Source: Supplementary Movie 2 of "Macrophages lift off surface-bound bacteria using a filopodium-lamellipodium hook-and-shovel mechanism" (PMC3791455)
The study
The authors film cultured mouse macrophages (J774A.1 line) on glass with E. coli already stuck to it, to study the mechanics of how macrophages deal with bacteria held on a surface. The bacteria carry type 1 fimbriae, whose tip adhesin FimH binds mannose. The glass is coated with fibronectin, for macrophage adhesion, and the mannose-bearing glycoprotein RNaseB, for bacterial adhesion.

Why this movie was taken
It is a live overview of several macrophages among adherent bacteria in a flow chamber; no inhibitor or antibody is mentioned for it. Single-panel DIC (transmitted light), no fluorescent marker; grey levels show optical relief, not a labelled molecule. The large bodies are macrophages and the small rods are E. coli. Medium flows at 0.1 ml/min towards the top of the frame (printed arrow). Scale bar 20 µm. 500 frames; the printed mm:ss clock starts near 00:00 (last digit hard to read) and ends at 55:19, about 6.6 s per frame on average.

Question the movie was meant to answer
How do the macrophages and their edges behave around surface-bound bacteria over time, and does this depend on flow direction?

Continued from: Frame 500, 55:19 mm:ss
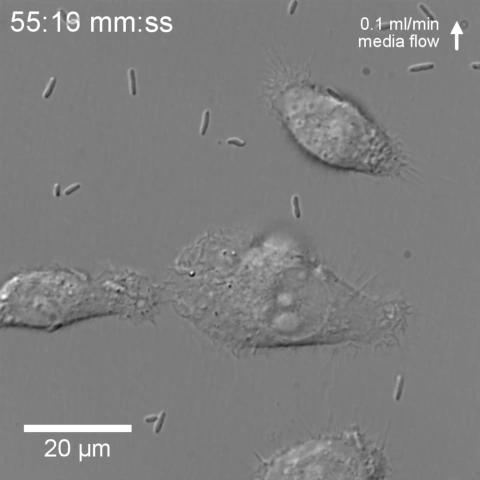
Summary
Macrophages take prey that FimH–mannose bonds hold to the glass by repeatedly probing, pulling and spreading over it. Actin probably drives the filopodia and lamellae, and retrograde flow with actomyosin contraction the pull. The left cell contacted its first rod by 05:39. The rod tilted from about 08:30, was loose by about 09:27, and was drawn inward until it faded near 19:30. A similar rod showed at that cell's downstream shoulder from about 27:36, distinctly from 31:36, and stayed there to the end, so the first catch probably remained at or near the surface. The upper cell kept an intermittent link to a small upstream rod from about 02:21, while spreading and rounding up repeatedly. It overran the rod within minutes at about 37:55–39:37. The central cell's rod turned about 90° in two steps by 37:31, then the cell spread around it. The left cell's second rod pivoted from about 16:30 but moved inward only between about 51:37 and 53:07. Rods often swung about one end, suggesting that their anchorage failed stepwise. By 55:19 fine strands spanned the last 3 µm or so between the left and central fronts. Phagosome closure, forces and bond rupture were never directly visible.

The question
The movie answers the first part clearly: edges extend filopodia and ruffled lamellae, withdraw, and return to anchored bacteria, with capture following local contact. On flow it answers partly. Filopodia surround the cells at 00:03 and 13:01, and fronts extend across and down the flow at 28:12. By 39:37 the upper cell had overrun prey on its upstream side, and the central cell had engaged prey on its downstream side, after that rod turned against the flow by 37:31. The left cell's captures, around 09:00–11:07 and at 53:07, ran mainly across the flow. I saw no consistent directional bias, but four cells at one flow rate, without a no-flow control, cannot exclude a weak one.

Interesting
First, capture delay varied greatly: about four minutes from contact to release for the left cell's first rod, over half an hour from first pivoting for its neighbour. Differences in anchorage or grip could explain this. The delays are clear, the cause uncertain. Varying RNaseB density or fimbriation, with traction measurements, would test it.

Second, one bacterium probably rode outside the upper cell from about 02:10 to 55:19. It lay flat on the downstream margin, stood upright and jutted outward by about 17:00, looked like a bright spot when seen end-on, and lay flat again late on. It was indistinct for part of that time. The left cell's first catch may have stayed at the surface in the same way. FimH may bind surface glycoproteins without promptly triggering engulfment. I am moderately confident that the upper cell's rod stayed outside. Staining with an antibody that cannot enter cells would check this, and soluble mannoside would test FimH's role.

Third, bacteria without visible macrophage contact rotated or slipped: one tilted by 30:00, and others turned or moved downstream from about 41 minutes. Anchorage may weaken through bond turnover or flow, which would make later captures easier. Growth is a less likely cause, because isolated rods kept their length over the hour. The movement is clear, the cause a guess. Cell-free chambers with and without flow would separate these.

